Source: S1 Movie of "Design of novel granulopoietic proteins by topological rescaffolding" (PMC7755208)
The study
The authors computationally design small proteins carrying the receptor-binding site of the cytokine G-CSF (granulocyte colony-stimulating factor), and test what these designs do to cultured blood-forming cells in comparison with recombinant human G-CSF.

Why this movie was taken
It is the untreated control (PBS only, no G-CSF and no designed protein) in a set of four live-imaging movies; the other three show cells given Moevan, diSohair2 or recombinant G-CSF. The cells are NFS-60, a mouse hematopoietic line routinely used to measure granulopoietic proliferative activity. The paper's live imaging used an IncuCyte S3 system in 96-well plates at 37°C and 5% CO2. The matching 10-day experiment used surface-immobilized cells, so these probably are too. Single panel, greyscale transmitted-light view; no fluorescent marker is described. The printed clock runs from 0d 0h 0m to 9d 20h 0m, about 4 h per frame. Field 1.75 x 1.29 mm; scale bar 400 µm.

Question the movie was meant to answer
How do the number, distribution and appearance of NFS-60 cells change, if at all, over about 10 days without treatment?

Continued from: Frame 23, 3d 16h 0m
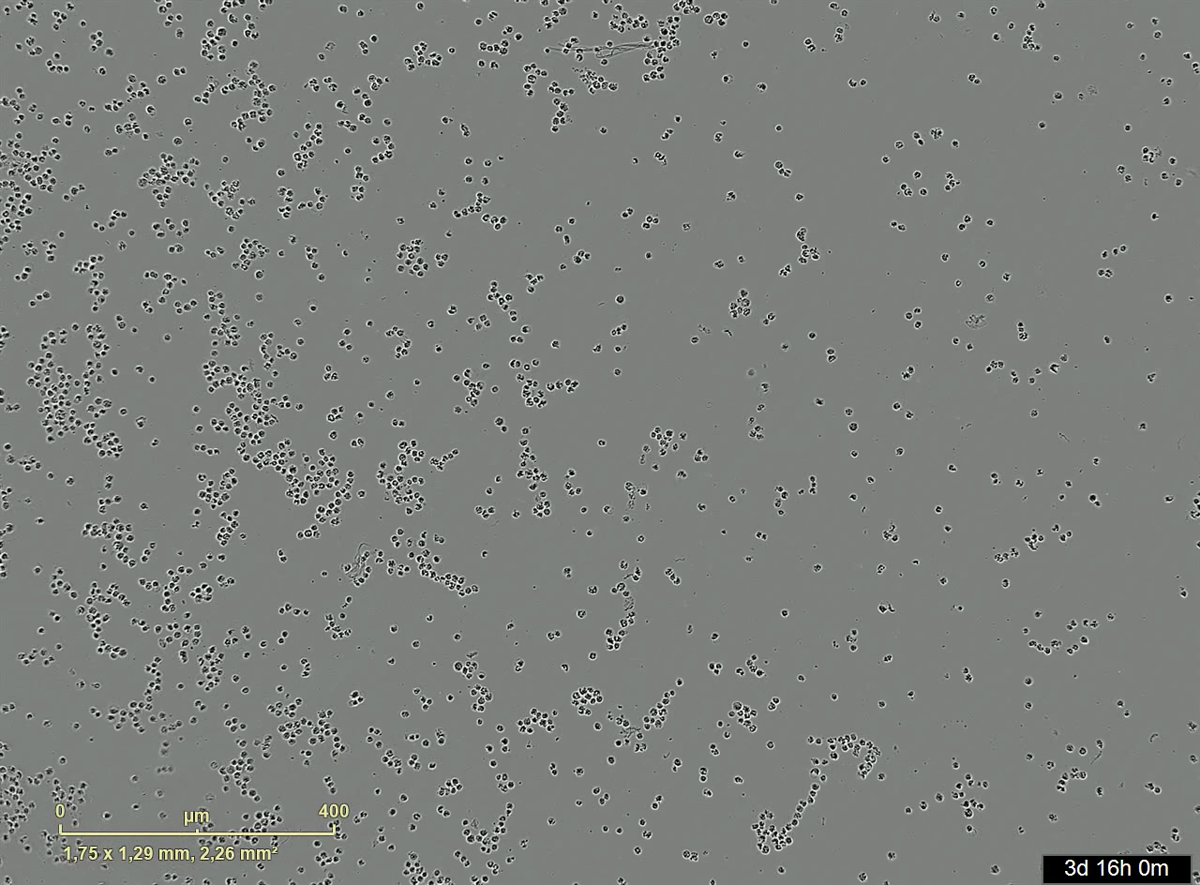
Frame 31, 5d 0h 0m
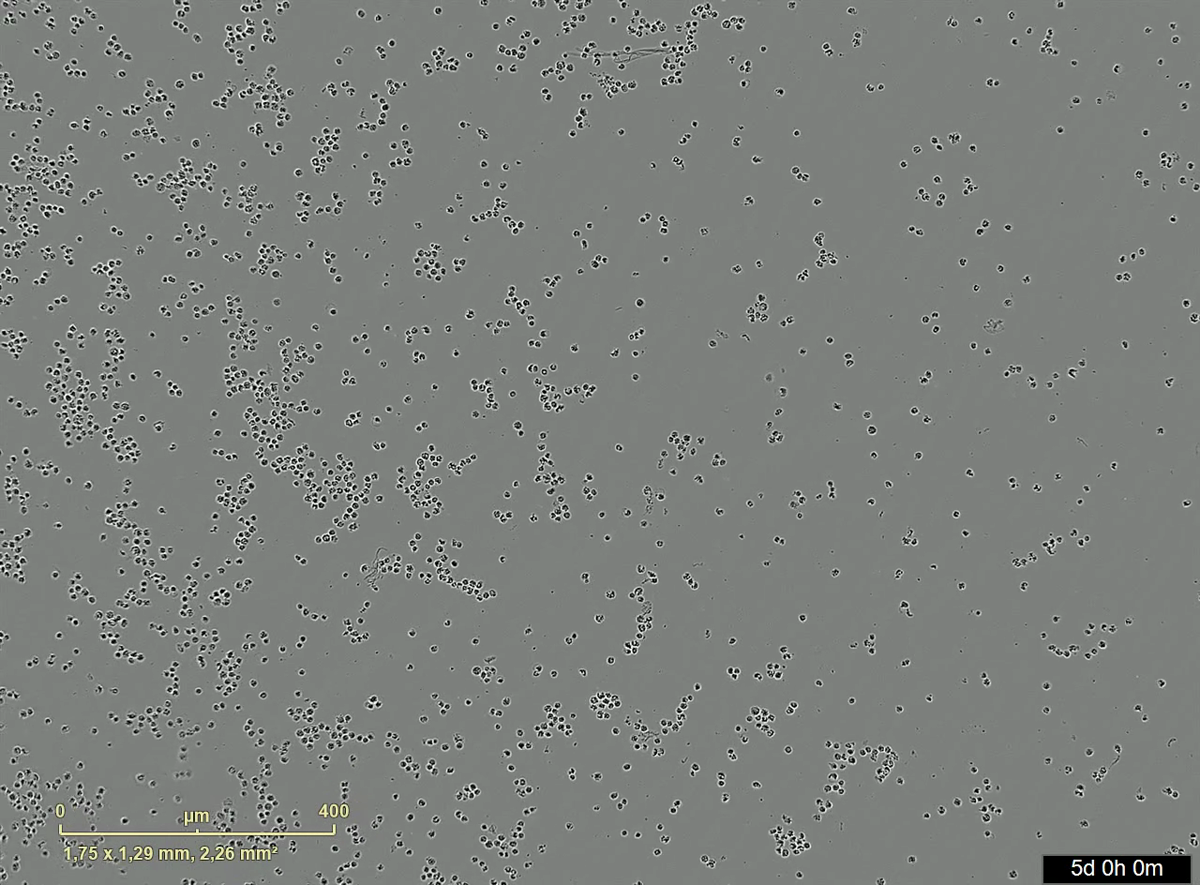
The NFS-60 population has almost stopped moving and still does not expand. Most of the rearrangement comes in the first 8 h: in the first 4 h the chain between the hooked group and the dense clump near the lower edge breaks, and cells beside the large clump line up into a short side branch, and by 4 d 0 h a few other groups have shifted as units. Over the next 24 h, clumps, rows and most single cells largely keep their neighbours, apart from small local shifts, while the fibres and cells shift together as the view moves.

This quiet spell weakens my idea that handling at every scan shuffles the cells; occasional disturbances fit better, and sustained crawling looks unlikely.

Given G-CSF, the same cell line fills a comparable field within about two days, so the absence of growing clusters here strongly supports a lack of effective mitogenic signalling. Most bodies remain dark-centred and whole, with little new debris. Without active movement or division, many are probably dead or deeply quiescent, but transmitted light alone cannot tell which.

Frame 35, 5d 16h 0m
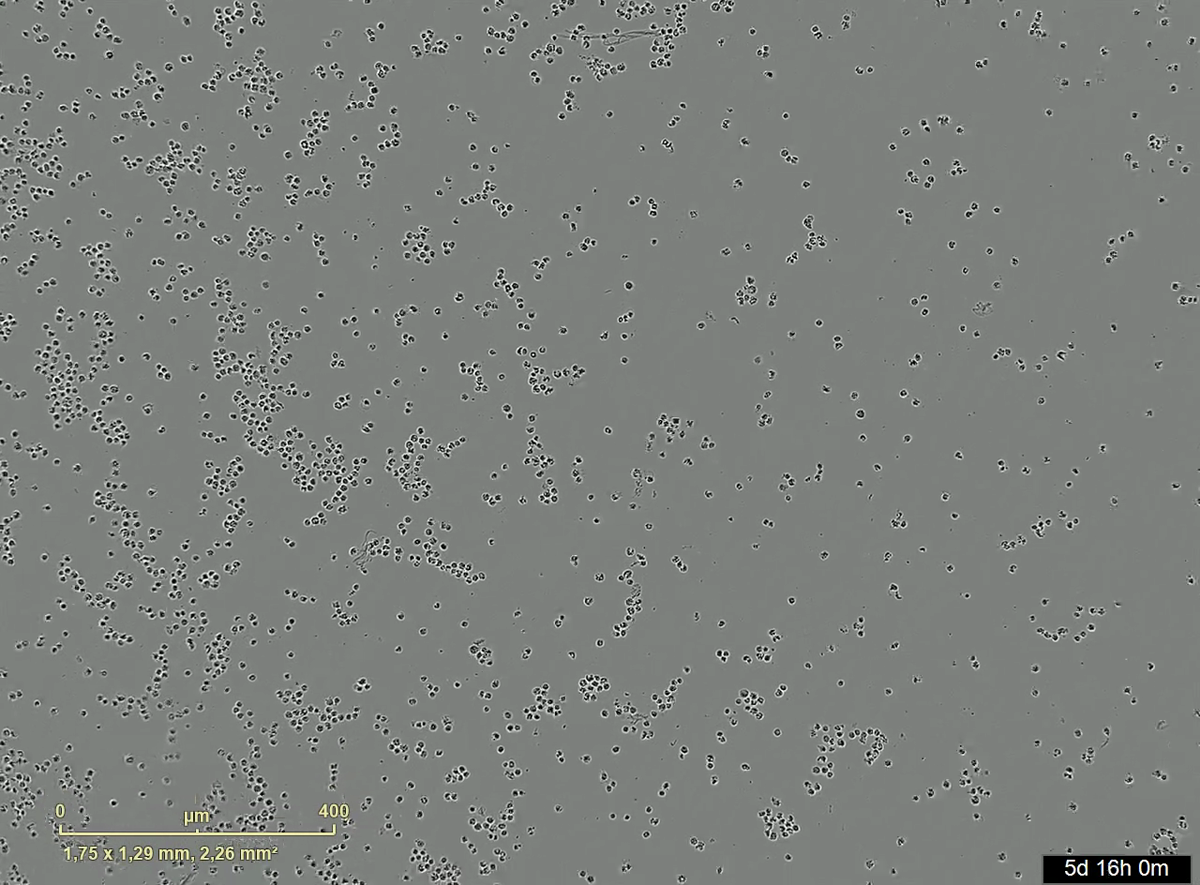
The NFS-60 population is essentially static over these 16 h: it neither expands, disperses nor breaks down. The large clump, the rosettes, the open ring and hook on the sparse side and most single cells keep the same neighbours, and cells move together with the fibres as the view shifts, so cells newly seen at the lower edge were not born here.

With the preceding 24 h, this makes more than a day and a half without obvious crawling or division, which would normally have reshuffled neighbours or enlarged groups. It fits an absence of effective G-CSF-type signalling and suggests that the earlier rearrangements were mostly passive, needing a disturbance that is now missing.

Most bodies remain compact, dark-centred and whole, with no clear increase in debris. Many are probably dead cells persisting without phagocytes to clear them, but deeply quiescent survivors would look similar without a viability marker.

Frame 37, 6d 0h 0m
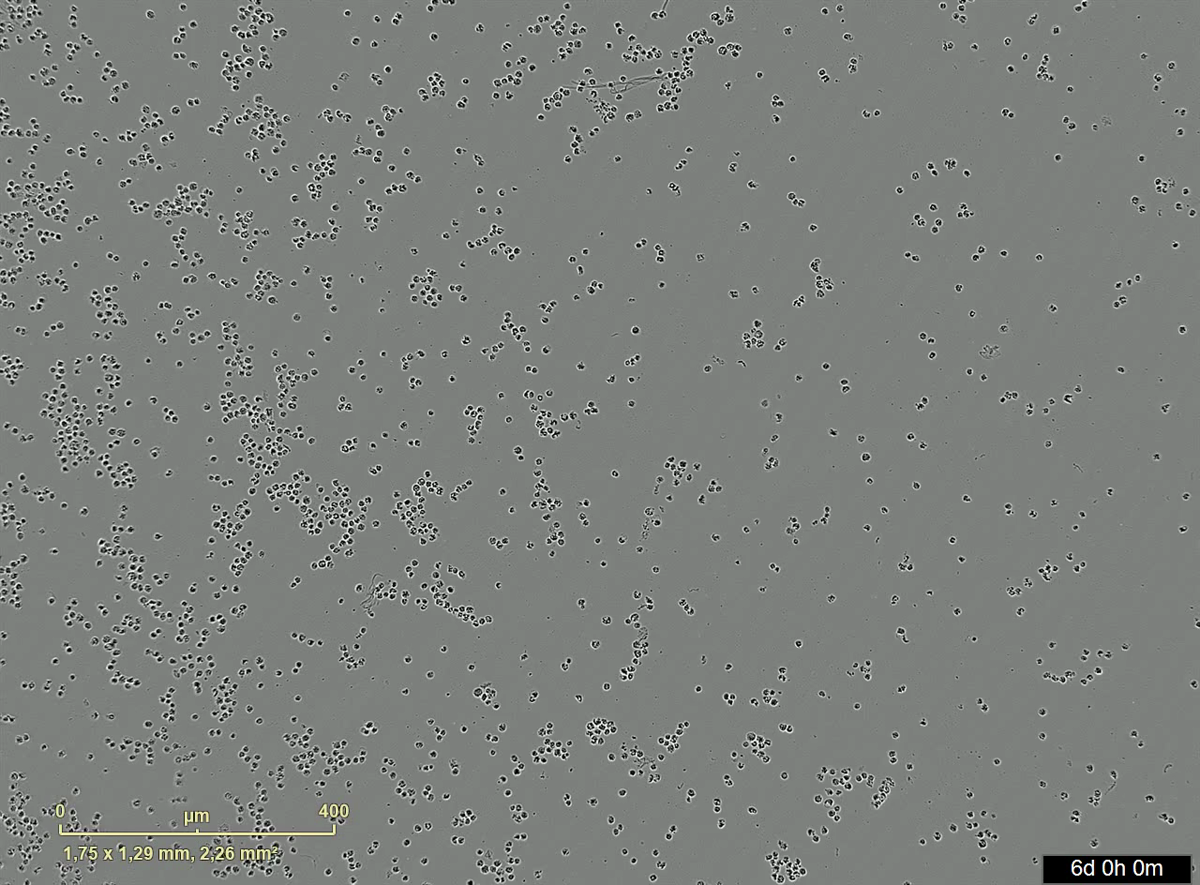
The NFS-60 population still shows no net growth or breakdown, and its only clear change is a small, late loosening of groups. For the first 4 h, clumps and singles keep their places. In the next 4 h, a narrow gap opens within the large clump, between its upper strand and lower mass, while the hook on the sparse side loses its arched shape as its cells shift relative to one another.

The whole view also steps by about 70 µm, but similar steps occur in the treated wells and follow the plate's position in the instrument, so the step does not by itself show that this well was disturbed. Fluid movement shifting loosely held cells remains the likeliest cause after such a long still spell, although weak contacts failing as cells degenerate, or renewed crawling by a few survivors, could contribute.

Most neighbours stay together, and no group gains cells as division would require. Rims look crisper at the end, but a softer image midway points to focus rather than recovery. Bodies remain compact and whole with sparse debris, consistent with absent mitogenic signalling; viability remains unknown.

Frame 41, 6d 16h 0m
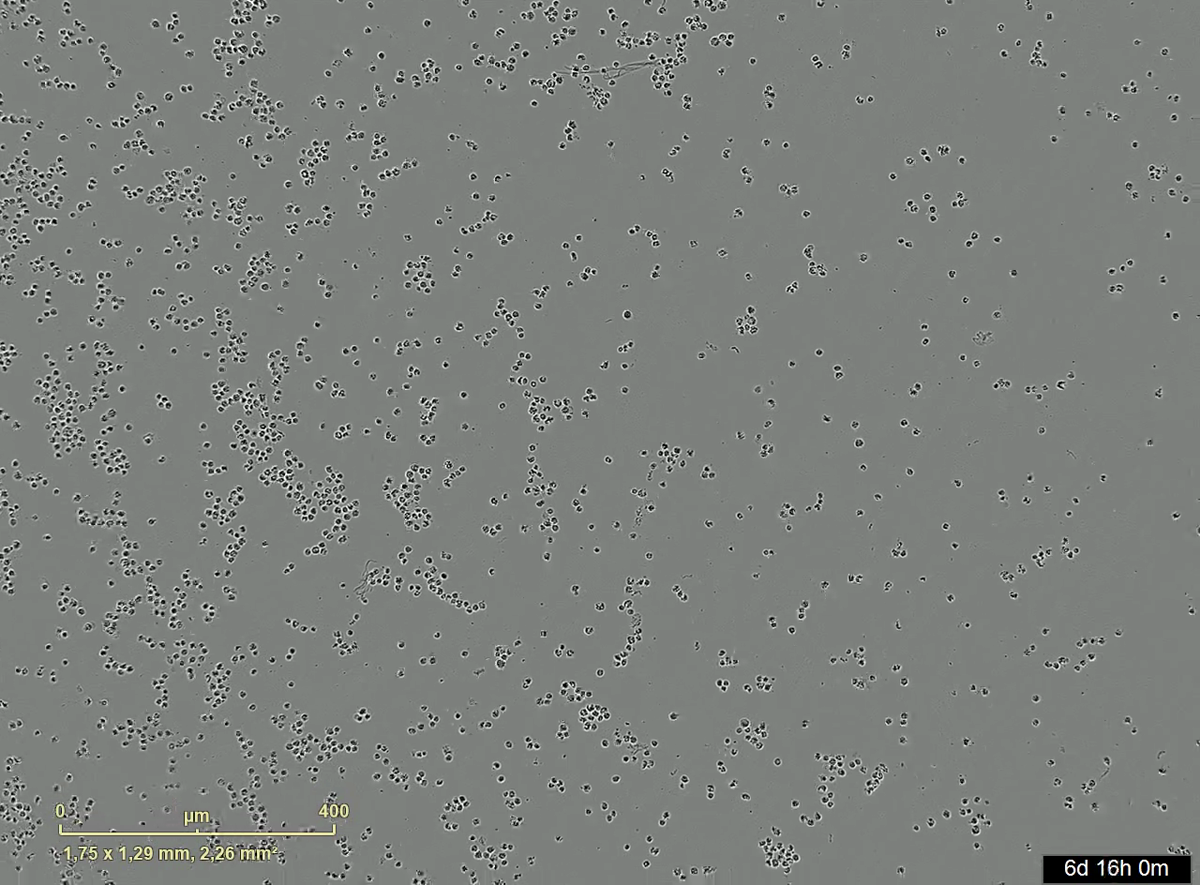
The NFS-60 cells rearrange again, most strongly at first and then more mildly, with no sign of growth. In the first 4 h, the narrow gap in the large clump largely closes, and the open group beside it packs together. A small cluster farther toward the sparse side shifts about 50 µm toward them, largely as one unit. For the next 12 h the large clump essentially keeps its shape, but about a tenth of the single cells change places in every 4 h, several times as many as during the still days before, and a few small groups are nudged or reshaped.

Because the gap closes so soon after opening, my suggestion that degenerating contacts caused it now looks less likely; loosely attached cells nudged back and forth by fluid or plate movement fit better. The cluster's travel as a unit suggests that its cells stick to one another more than to the surface. Pulling or crawling by a few live cells remains possible, but most neighbours of the moving cells stay fixed.

The clumps tighten without clearly gaining cells, consistent with absent mitogenic signalling. Most bodies stay compact and whole with sparse debris, so survival remains unresolved.

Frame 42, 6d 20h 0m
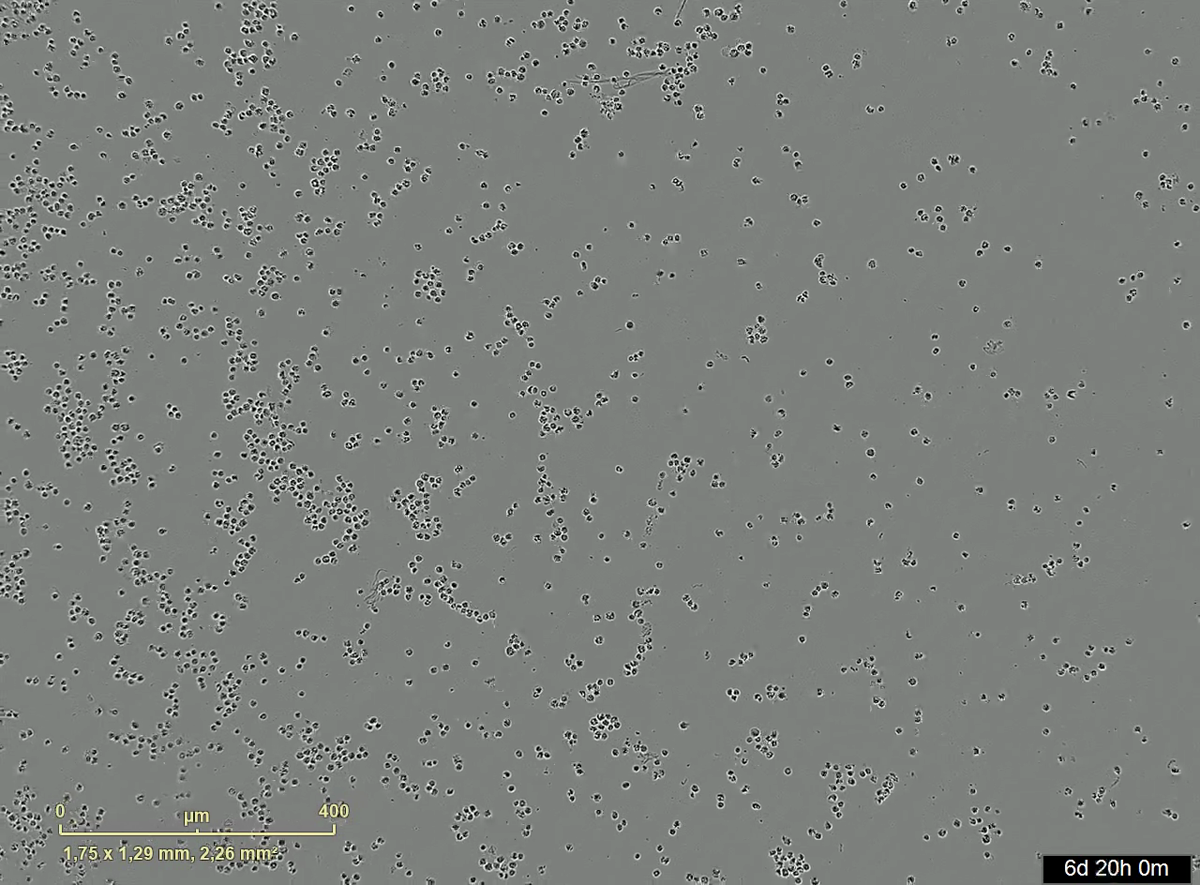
The NFS-60 cells are being shuffled again over these 4 h, yet the population neither grows, disperses nor breaks down. The large clump, the open group beside it and the compact rosettes keep their shapes, but about one single cell in seven changes place, on the sparse side as much as on the crowded side. Several small groups slide or re-form: a short, nearly straight row near the large clump breaks up into a more irregular group, a cluster high on the crowded side shifts, and another toward the lower edge moves as a unit. Cells appearing or vanishing at the edges are carried by the shift of the whole view.

Movers lie beside cells that do not stir, which fits a mixture of firmly and weakly held cells slipping as the medium moves, although residual crawling by a few survivors is possible. Bodies remain compact and mostly whole, with little new debris. This prolongs the non-proliferative state expected without effective mitogenic signalling, but does not separate quiescent cells from intact corpses.

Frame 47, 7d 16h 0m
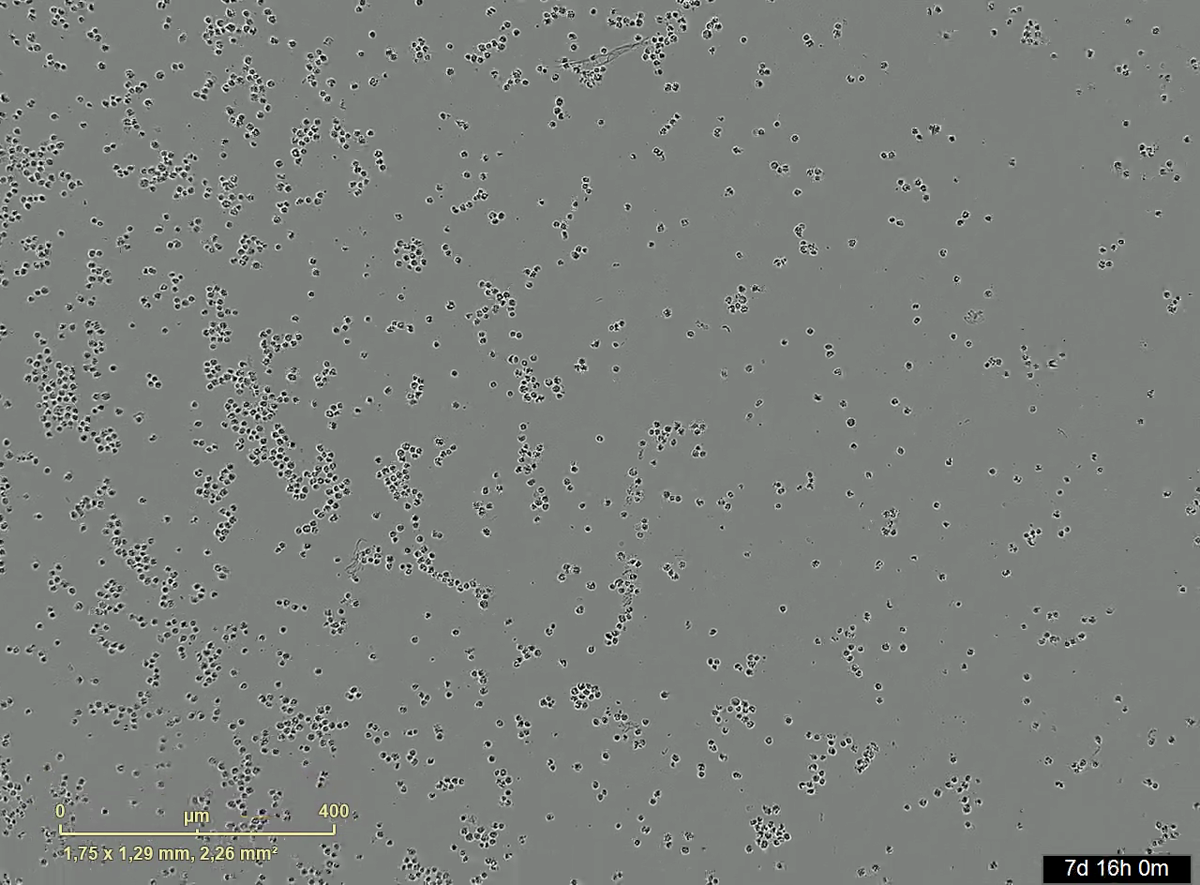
The NFS-60 population still does not grow, and reshaping of its weakly held groups is its only clear activity. The movement runs through the first 12 h, with an eighth or more of the single cells changing place in each 4 h, and then falls sharply. Within it, a short upright strand beside the large clump's upper part bends over into a sideways branch, a compact group farther up the crowded side loosens, and a group toward the lower edge slides as a unit. After 7 d 8 h the large clump, most rosettes and most singles largely keep their neighbours, and the wider shifts of cells and fibres together are displacement of the view.

Neighbouring groups respond differently, one bending while another opens, so a uniform push on every cell is too simple. Uneven attachment to the surface and to one another could let mild fluid movement shift only the loosest cells; residual crawling by a few survivors remains possible.

No group expands as division would require, even after more than a week, consistent with absent effective mitogenic signalling. Most bodies remain compact, dark-centred and whole, without a clear rise in debris, so quiescent cells and intact corpses still cannot be told apart.

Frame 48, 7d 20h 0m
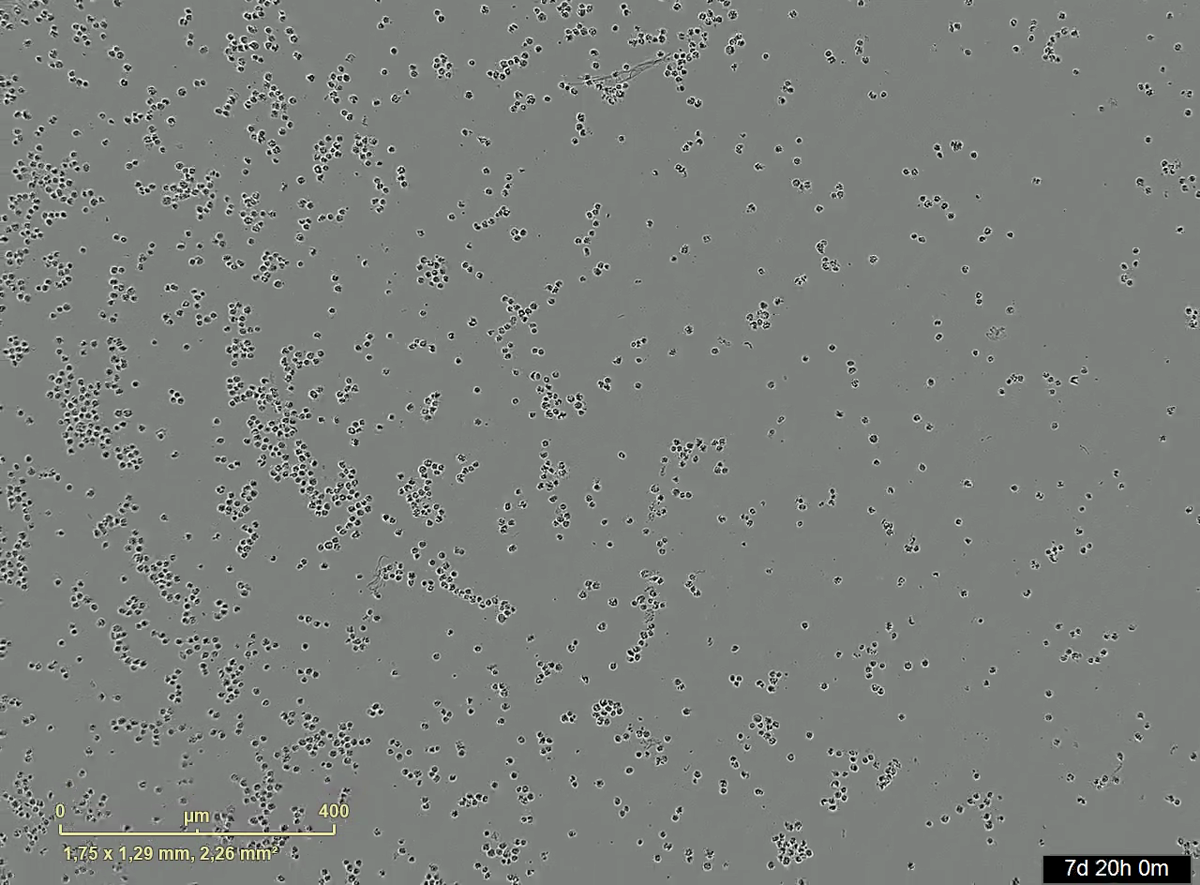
The NFS-60 population remains non-proliferative, with only local tightening among otherwise stable neighbours. The large clump, its sideways branch and most rosettes keep their arrangement, and they travel with the fibres as the whole view shifts, so cells newly seen along the crowded edge are not offspring. Two loose groups do change: an open ring toward the lower middle closes into a compact rosette, and a straggling group high on the crowded side gathers more tightly. Neither clearly gains cells, as division would require.

Weak cell-cell contacts probably hold cells together when a slight flow or plate movement brings them close. Limited crawling by a few survivors could do the same, but most nearby cells stay still. Nearly eight days without expansion fits absent mitogenic signalling. Bodies remain compact and mostly whole with sparse debris, so arrested survivors and persistent corpses still look alike.

